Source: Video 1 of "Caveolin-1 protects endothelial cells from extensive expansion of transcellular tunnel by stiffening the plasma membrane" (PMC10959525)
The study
The authors treat human umbilical vein endothelial cells (HUVECs) with ExoC3, a Clostridium botulinum exotoxin that inactivates the small GTPase RhoA. Such toxins are known to induce transendothelial cell macroapertures (TEMs), tunnels that pass right through the cell. The authors test whether the caveolae components caveolin-1 and cavin-1 affect these tunnels, using siRNA knockdown.

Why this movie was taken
It is the control siRNA condition, for comparison with knockdown cells filmed the same way. A living HUVEC expresses LifeAct-GFP (grey, labels F-actin) and received control siRNA, then ExoC3 at 100 µg/ml for 24 hr before filming. Spinning disk confocal, single panel. TEMs are seen as dark areas inside the cell, and the LifeAct signal around them is used to outline them. About one frame every 15 s; the printed clock runs from 00:00 to 59:56 min. Played at seven images per second. Scale bar 10 µm.

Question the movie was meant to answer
In a toxin-treated control cell, where are tunnels found, and how do their number and size behave over one hour?

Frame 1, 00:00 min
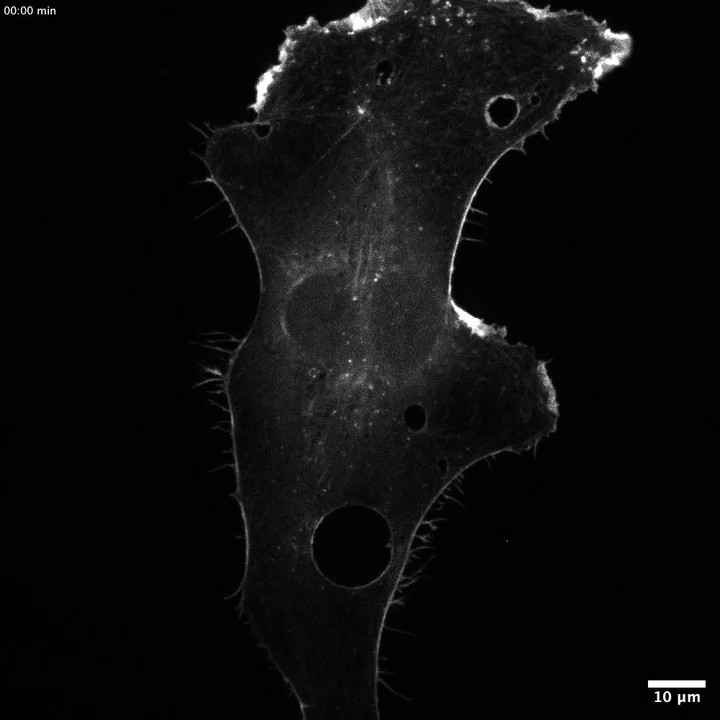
This endothelial cell normally keeps itself thick and taut through RhoA, which drives actomyosin contraction and stress-fibre assembly. ExoC3 inactivates RhoA, and the cell's actin after 24 hr fits the expected loss of tension: LifeAct reports only a few faint fibres between two nuclear outlines, while F-actin is concentrated in ruffling lamellipodia, thin spikes and a smooth cable along the concave edges. Rac- and Arp2/3-driven protrusion has probably been left largely unopposed. The cell is probably binucleate, consistent with RhoA's known role in cytokinesis.

In other work, such relaxed cells spread and thin until the upper and lower membranes meet and fuse. Membrane tension then widens the opening, line tension from an actomyosin cable limits it, and Arp2/3-driven, lamellipodium-like extensions close it (PMC5490010). Caveolae are thought to buffer membrane tension and shape, so this cell, with its caveolar proteins presumably intact, sets the baseline.

The cell already carries several tunnels at different sizes: one about 14 µm across in the lower body, others of roughly 4–6 µm, and a few small openings. All lie away from the nuclear region, in what is probably thinner cytoplasm. F-actin edges the larger ones, thickly around the round tunnel in the upper lobe but only as a fine line around the largest, so rim strength does not simply follow size. One frame cannot say which are opening or closing.

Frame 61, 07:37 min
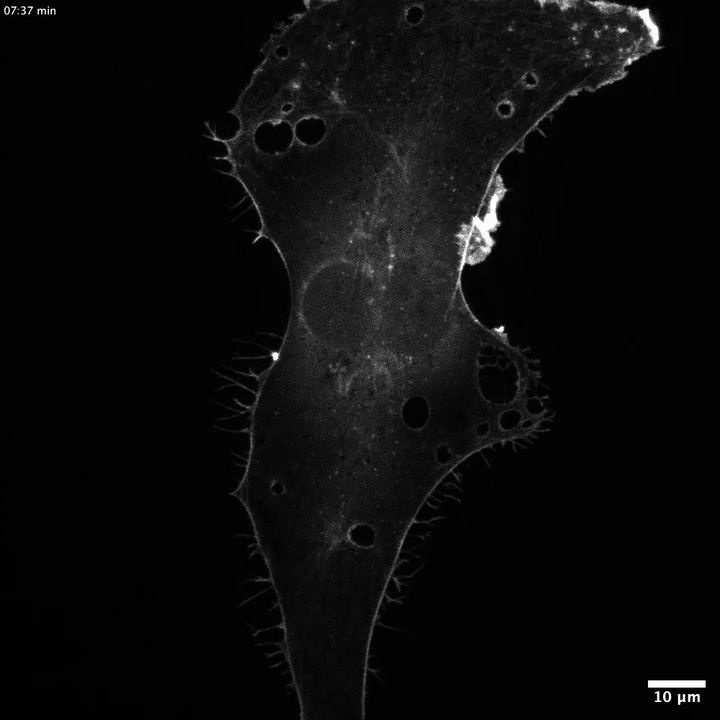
The cell opens and seals tunnels at the same time, in different places, and the count rises from about seven to about fifteen. The largest one closes steadily, from about 14 to about 4 µm, while a fine haze of F-actin builds on one side, suggesting that actin assembly at the rim, perhaps with membrane addition, drives closure despite RhoA loss. The thick-rimmed tunnel in the upper lobe also shrinks, though it partly reopens around 04:50.

Small tunnels in the upper lobe run whole cycles in well under a minute. One is open by 03:02, gains an F-actin cap by 03:18 and is filled by 03:33; another opens at 03:18 and is filled by 04:03. Actin enrichment follows opening, so it looks like a response to the hole.

Other openings cluster and last. The side lobe perforates progressively from about 1 min. The opposite shoulder of the upper lobe gains two tunnels of about 5–7 µm between 03:48 and 05:04, separated only by a thin actin-lined bridge. Both regions lose most of their bright lamellipodial actin beforehand or meanwhile, while a new ruffle grows on the concave edge. Losing that meshwork probably leaves a thin sheet prone to fusion.

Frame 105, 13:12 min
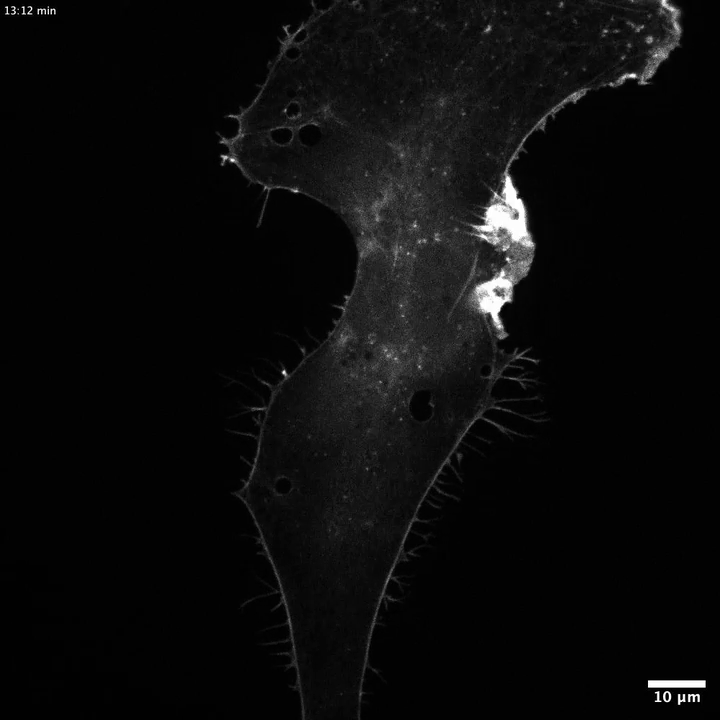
Closing now outpaces opening. The former giant tunnel seals between 08:22 and 09:23, leaving a short F-actin streak that persists for about three minutes before fading, which supports rim-driven actin closure. The thick-rimmed tunnels in the upper lobe vanish, and the pair at the opposite shoulder shrinks to about 3–4 µm although a small neighbour appears beside it. The side lobe loses nearly all its tunnels as it retracts, leaving long fibres, so some may have collapsed with the sheet or broken through the margin instead of healing. A mid-body tunnel persists at about 5 µm, so lifetimes vary.

The cell also shifts its waist. One concave edge jumps inward about 5 µm between 09:54 and 10:24, then creeps about as far again, probably after an adhesion fails; stored elastic tension or residual contractility could drive the recoil. Opposite it, the ruffle spreads along most of the concavity and overruns the edge cable, part of which survives as straight fibres behind it, consistent with Rac-driven protrusion. Such reshaping may redistribute membrane tension and favour closure, though this is only correlation.

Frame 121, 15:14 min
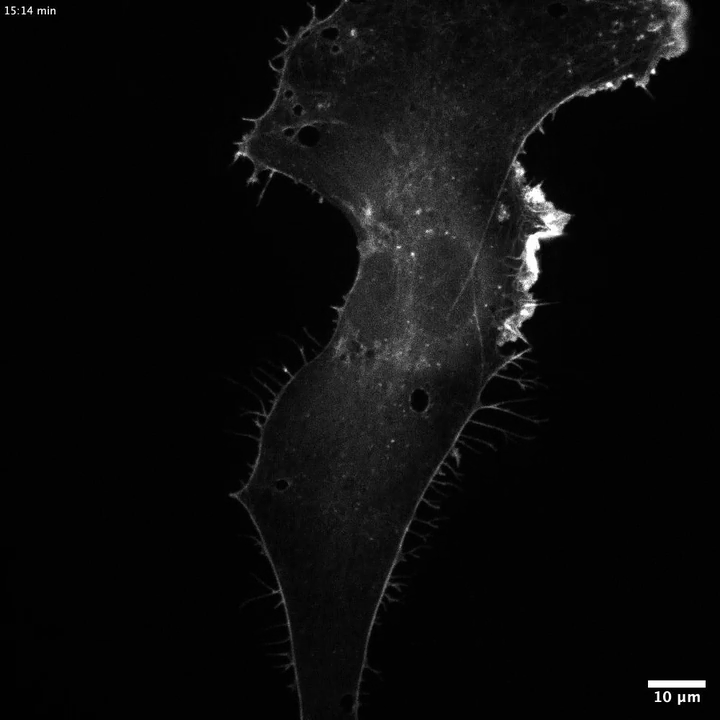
Shrinkage still dominates, but the cell keeps making new tunnels, now also in the sheet laid down by the ruffle. There a tunnel of about 2 µm is visible at 14:43, is actin-rimmed by 14:59 and is filled by an F-actin patch at 15:14, so fresh sheet close to the ruffle can open and repair within about 30 s.

The mid-body tunnel narrows from about 5 to 3–4 µm and loses its notch, its tail-side neighbour shrinks to about 2 µm, and the tiny one by the side lobe disappears. At the shoulder, one of the paired tunnels halves while its neighbour holds near 4 µm, so closure is controlled locally. The tunnel at the shoulder tip vanishes as that margin retracts about 3 µm; healing and rupture through the edge cannot be told apart. New openings appear in the upper lobe, the largest about 3 µm.

The ruffle first compacts into a continuous band by 13:42, then pushes unevenly outward, by about 6 µm at its peak, leaving a thin, actin-poor sheet behind. Branched actin is probably turning over quickly at the front.

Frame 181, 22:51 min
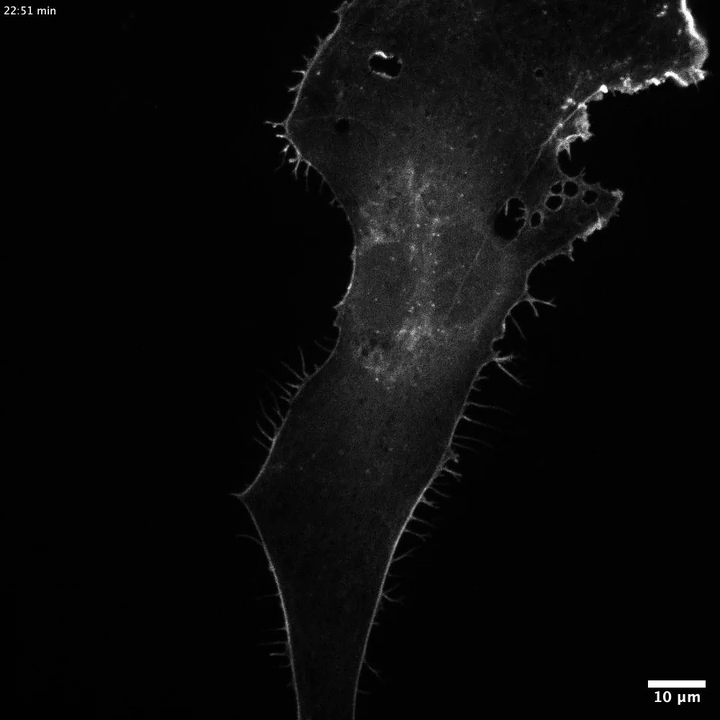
The new protrusion now becomes the main site of tunnel formation. At its base, about 2 µm from the F-actin patch that had just sealed the first hole there, a new one appears at 15:29, is capped on its ruffle-facing side by 15:44, yet widens to about 4 µm by 16:30 and later to roughly 6–7 µm. A second follows toward the tip at 18:17 and more from 19:03, ending as a cluster of roughly 2–3 µm openings separated by actin-lined bridges. Meanwhile the ruffle breaks up, its flanks withdraw and the remaining tip advances while losing actin. This supports the idea that sheet left behind a ruffle is thin and fusion-prone, even right beside a nucleus.

Elsewhere closure prevails: the mid-body and tail-side tunnels disappear and one shoulder tunnel remains, near 2 µm. In the upper lobe, a tunnel of about 4 µm opens by 17:31–17:46, is ringed by F-actin at 18:02 and is filled by 18:47. Another appears at 21:20, grows to about 5 µm and gains an F-actin cap. In other work, MIM recruits Arp2/3 to tunnel rims for closure (PMC5490010), which could explain the caps. Actin spikes jutting into the basal tunnel may be similar assembly or broken bridges.

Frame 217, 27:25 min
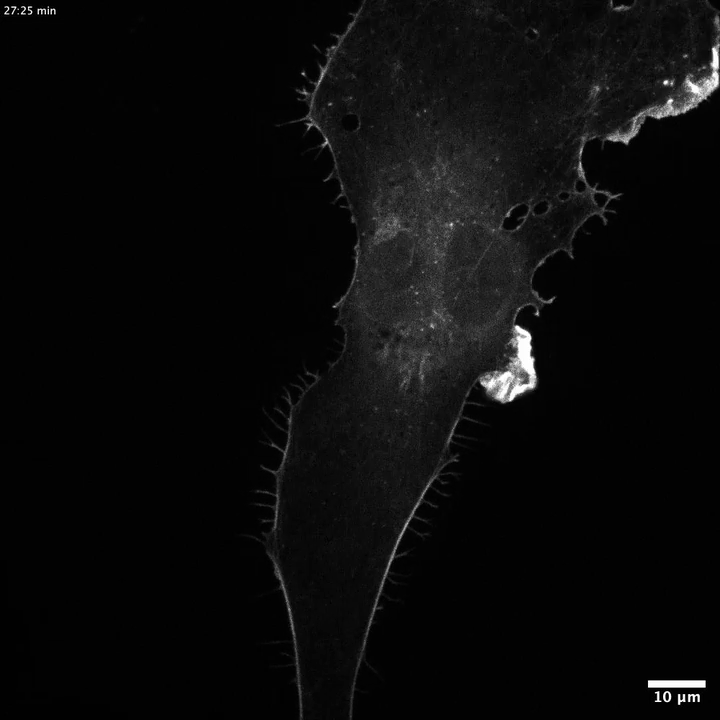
The cell closes tunnels where rim actin builds up and starts a new, strong protrusion elsewhere. The capped tunnel in the upper lobe shrinks from about 5 to 2 µm within a minute, lingers as a small hole and is sealed by about 26:40, while the shoulder tunnel, never capped, widens slightly to about 2.5 µm. Near the upper-lobe lamellipodium, a tunnel of about 3 µm opens at 24:07 and is filled with F-actin by 24:53, and two more pass through the same ring, cap and fill sequence by 25:24 and 26:24, which supports local, actin-driven closure. The basal tunnel narrows to about 5 by 3 µm after F-actin thickens along its lining from 23:22, so the earlier spikes were more likely assembly than broken bridges. Beside it, small tunnels nearly vanish by 25:08, then openings reappear along the same line, suggesting resealed sheet stays thin and easily reopened.

The perforated protrusion withdraws into scallops between persisting spikes, probably adhesion sites. A new ruffle below the nuclei flares at 23:37, dwindles by 24:23, then surges from 24:38 to about 9 by 13 µm, and the upper-lobe lamellipodium advances roughly 7 µm. The opposite pointed corner snaps back about 5 µm between 24:23 and 25:08, consistent with lost adhesion.

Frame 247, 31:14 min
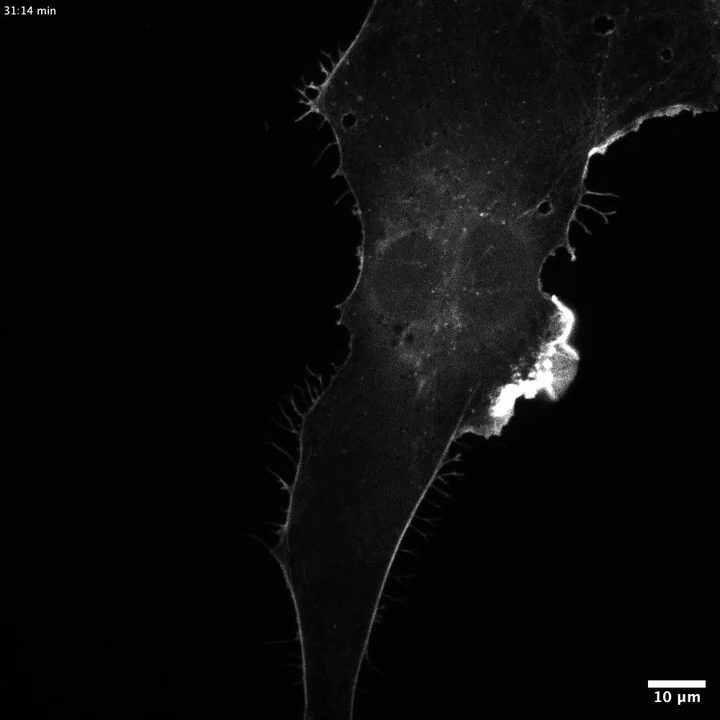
The cell now seals most of the tunnel row beside the nucleus while its actin machinery is committed to the new ruffle. The two small tunnels toward the tip disappear by about 29:58. The basal one narrows to an actin-lined slit and closes by 30:28, leaving an F-actin streak, much as the former giant did. Its neighbour first widens to about 3 µm, then shrinks to roughly 2 µm. Local membrane tension may be passed between adjacent openings, though the two could also have partly merged. The protrusion around them withdraws, leaving long retraction fibres at probable adhesion sites.

Below the nuclei, the ruffle extends to a band nearly 30 µm long and advances about 7 µm, leaving a dimmer sheet behind. By 31:14 the band breaks into clumps and throws a fan ahead, consistent with rapid branched-actin turnover. No clear tunnel has opened there yet.

As the upper-lobe lamellipodium thins, small tunnels turn over there quickly. One opens at 27:41 and is joined by a neighbour at 28:26, and F-actin has filled both by 28:57; another opens at 29:43 and is filled by 30:44. Two newer ones, about 4 and 2 µm, gain F-actin rims within 15–30 s of opening. The tunnel at the opposite shoulder persists near 2.5 µm.

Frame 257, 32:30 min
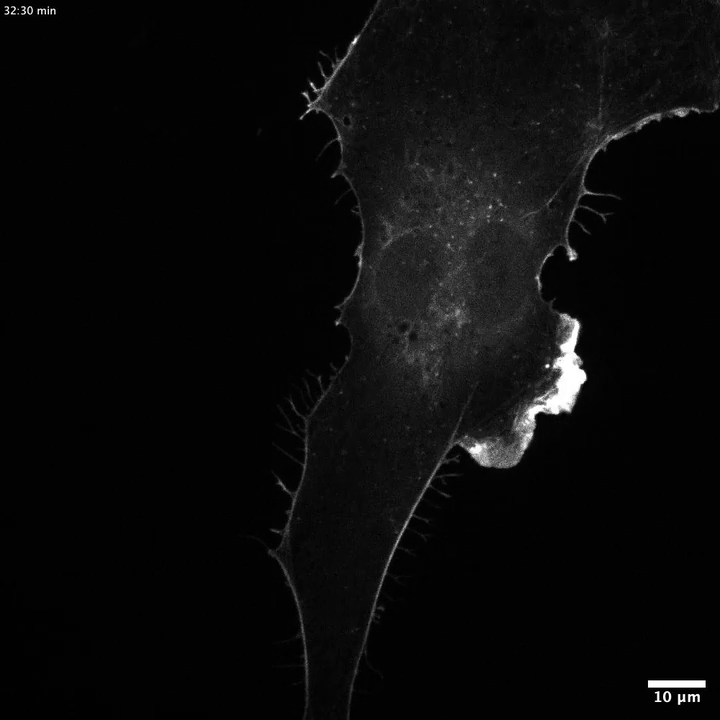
The cell now closes nearly all its remaining tunnels at once, leaving it almost intact. In the upper lobe, F-actin builds up on one side of the roughly 4 µm tunnel by 31:45, thickens into a cap at 32:00 and fills the opening at 32:15. By 32:30 only a faint actin trace remains. Its 2 µm neighbour follows the same course, strengthening the case for closure by actin assembled locally at the rim. The last tunnel beside the nucleus seals differently in form: an F-actin ring thickens all round it by 31:45, then it narrows to nothing by 32:30. The shoulder tunnel narrows from about 2.5 to 1.5 µm.

Such near-synchronous closure at distant sites hints at a cell-wide fall in membrane tension acting alongside local rim actin, though coincidence is possible.

Below the nuclei, the ruffle's first fan fills out by 31:45, then turns ragged and compacts, and a second fan pushes out about 5 µm nearer the tail. The dim sheet behind still shows no clear tunnel, so actin loss alone does not promptly open one.

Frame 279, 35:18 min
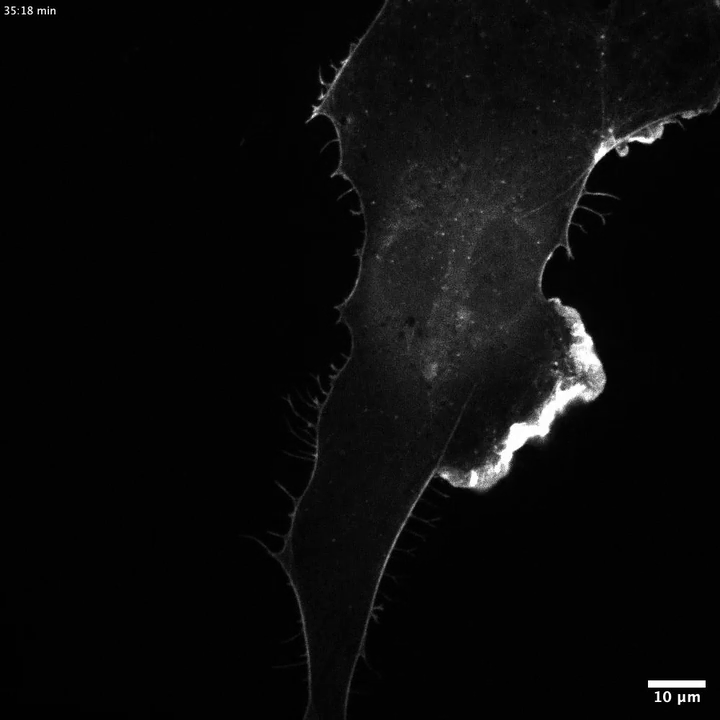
The cell briefly reaches a state with no clear tunnels, around 34:47–35:03. The shoulder tunnel dwindles to a dim spot of about 1 µm, too small to tell whether it is still open. Even with RhoA inactivated, the cell can therefore regain an apparently almost continuous sheet. It is not fully quiet: in the upper lobe, about 1 µm from the tunnel sealed at 32:15, a small one reopens at 33:46 and is filled by a bright F-actin spot by 34:32–34:47, which suggests healed sheet is easily reopened. At 35:18 another dark opening is just appearing at the edge of the field. The small dark spots beside the nuclei keep their place and never gain actin rims, so they are more likely vacuoles than tunnels.

Protrusion continues in pulses. The ruffle below the nuclei joins its two fans into one band, compacts by 33:16, fans out by 33:46–34:17, narrows at 34:47 and fans again at 35:18. This rhythm of roughly a minute or more suggests repeated bursts of branched-actin assembly, with the front folding back between them. Net advance is about 3–4 µm. The band's tail-side end creeps about 6 µm along the margin, overtaking more of the edge cable, which survives inside the sheet. A weaker ruffle strengthens on the upper concave edge.

The opposite lower margin withdraws about 2 µm, so the cell may be shifting membrane toward the ruffle, perhaps relieving tension elsewhere.

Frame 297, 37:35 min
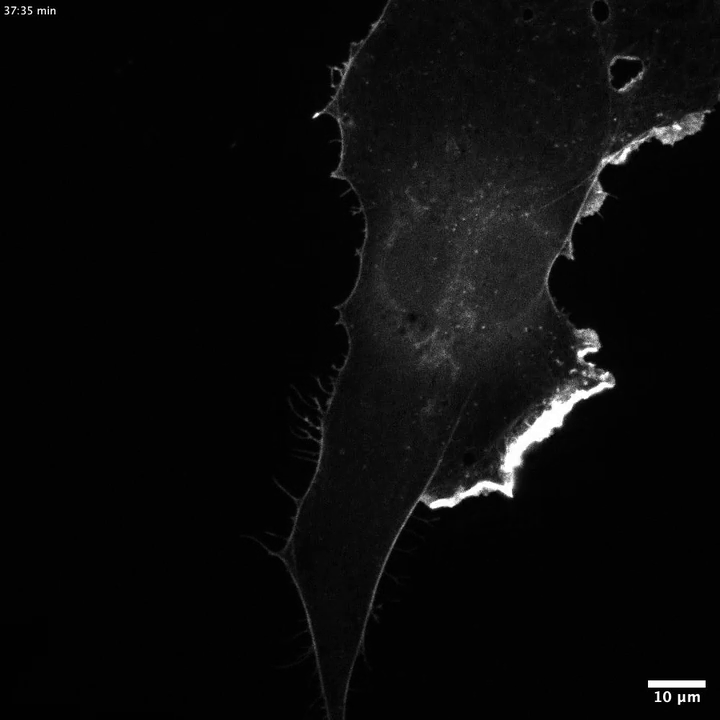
The cell's tunnel-free state proves brief: within 15 s of the last view, a tunnel about 5–7 µm across opens in the upper lobe. It widens only slightly by 35:48, so opening is much faster than closure. The long F-actin fibre beside it probably limits spreading on that side. F-actin already edges it by 35:48, the rim turns irregular by 36:04, and a thick one-sided cap forms by 37:05; at 37:35 an actin-edged opening of about 5 µm remains, repeating the earlier rim-assembly pattern. Two more openings, roughly 3–4 and 2 µm, appear nearby, so this region again favours fusion.

The ruffle loses its nucleus-side flank by 36:04, then fans out at its tail-side end around 36:49–37:05 and compacts again. In the thin sheet behind it, a rimless dark spot of about 2 µm appears by 37:35, possibly the first tunnel there, though a vacuole is not excluded. Lamellipodia strengthen on the upper concave edge while the tail narrows from about 6–7 to 3 µm, so tension and membrane may be redistributing.

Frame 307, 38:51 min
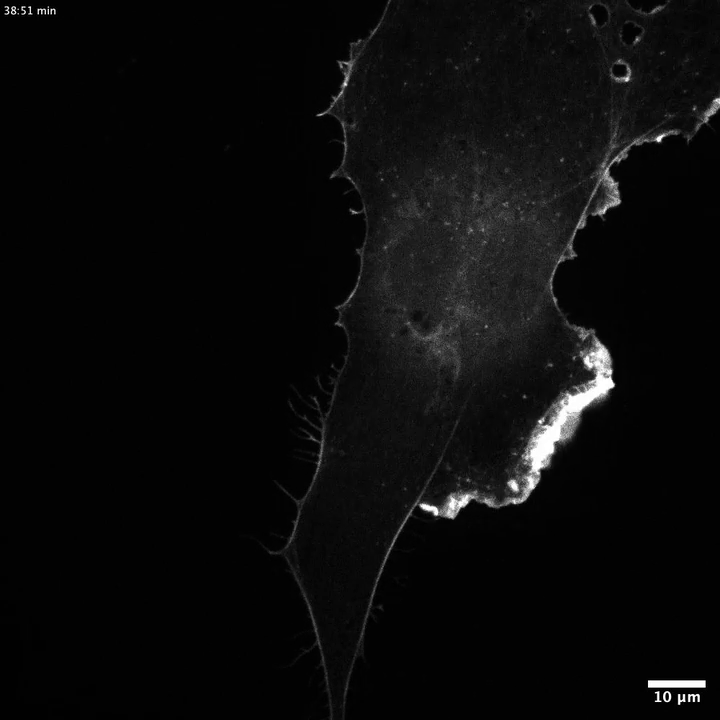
The thin sheet behind the ruffle opens tunnels and reseals them within about 30 s, as fast as the quickest cycles seen earlier in the hour. The rimless spot near its tail-side end is joined by a second opening by 37:50, the larger edged by F-actin. By 38:06 only two F-actin dots remain, and they fade by 38:21. The earlier vacuole alternative now looks unlikely. Tunnels this small have little area to fill, and branched-actin machinery is probably abundant nearby.

The upper lobe remains prone to opening. Its actin-edged tunnel shrinks from about 5 to 3 µm and rounds up, and the 2 µm opening nearly seals, yet two more tunnels appear from 38:36 to 38:51, one about 3–4 µm across and a larger one cut off by the field edge. Meanwhile, the adjoining lamellipodium loses most of its F-actin, again linking weakened meshwork with perforation, though only by timing.

The ruffle bridges its nucleus-side notch by 38:06, and its middle bulges about 4–5 µm outward by 38:51.

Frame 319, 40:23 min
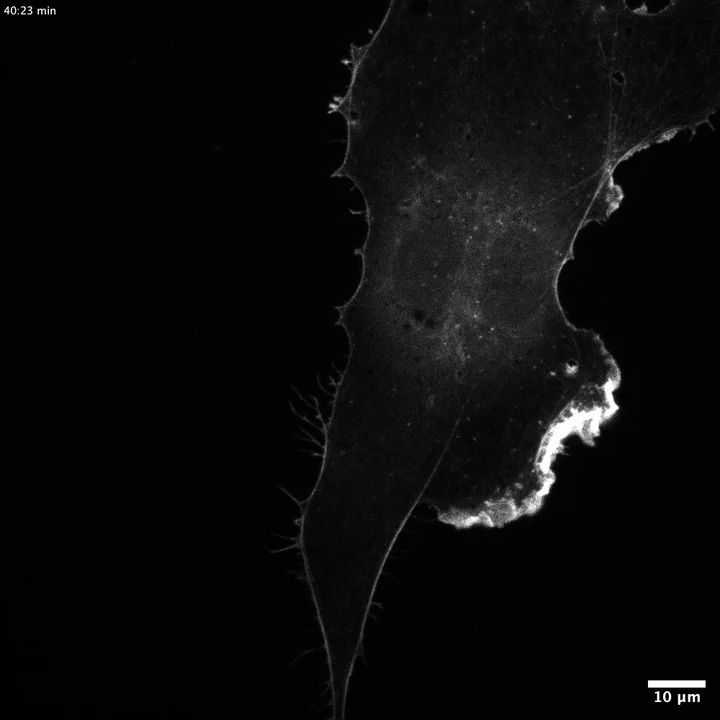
The cell runs a complete rim-repair sequence behind the ruffle's nucleus-side flank. A nearly rimless tunnel of about 2–2.5 µm is open by 39:37, gains an F-actin ring by 39:52, and by 40:23 has narrowed to roughly 1 µm with a bright cap. Because actin enrichment follows opening and precedes narrowing, it looks like a response to the hole, probably curvature-sensed branched assembly, rather than pre-existing cortex.

In the upper lobe, closure again outpaces opening. One tunnel of about 4 µm fills with F-actin around 39:37 and leaves only a trace, and its neighbour seals by 40:23. The rounded one shrinks from about 3 to 2 µm as its ring dims, so rim actin may be dismantled as closure proceeds. The tunnel cut off by the field edge persists. The adjoining lamellipodium stays actin-poor throughout, so losing that meshwork may permit perforation but does not prevent repair.

The ruffle's tail-side end fans, collapses into a line at 39:37 and fans again, while its nucleus-side flank dims.

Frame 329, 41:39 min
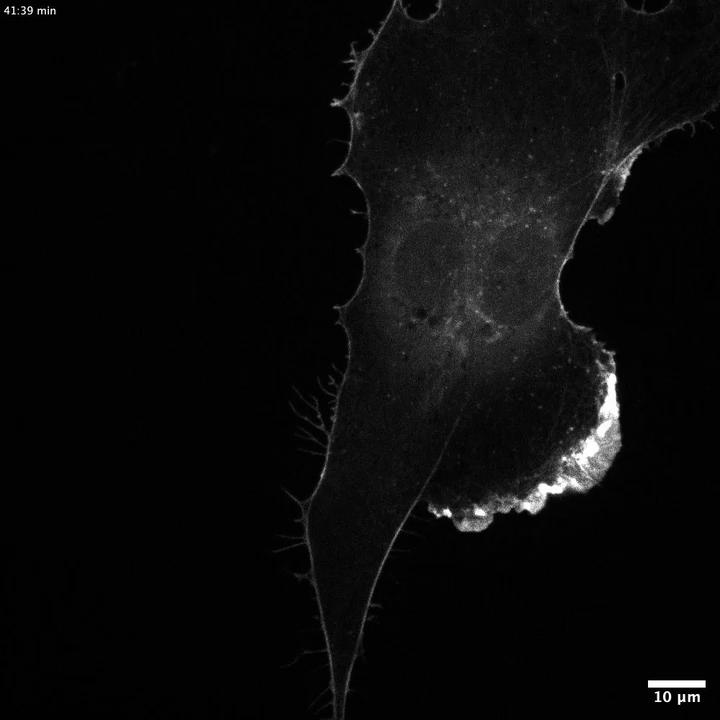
The cell finishes its repair behind the ruffle, sealing the capped 1 µm tunnel by 40:38 and leaving F-actin spots that fade within about 15 s, so the rim machinery seems to disassemble once there is no hole. In the upper lobe, tension probably still favours opening. A rimless dark patch of about 3–4 µm next to the edge-hugging spikes reaches nearly full width by 40:38, about 7 µm and partly beyond the field, and is lined with F-actin by 40:53–41:08, again showing that rim assembly follows opening. The other field-edge tunnel persists. The rounded one stops shrinking and stretches to about 3 by 2 µm along the neighbouring actin fibre, which may carry anisotropic tension.

The ruffle fills its central notch, advancing roughly 7–8 µm there in just over a minute and turning a concave front convex. Bright clumps lie behind a dimmer fan, consistent with folded or denser older actin behind newly extended sheet. The tail-side end again collapses to a line and refans, and the sheet behind shows no clear tunnel.

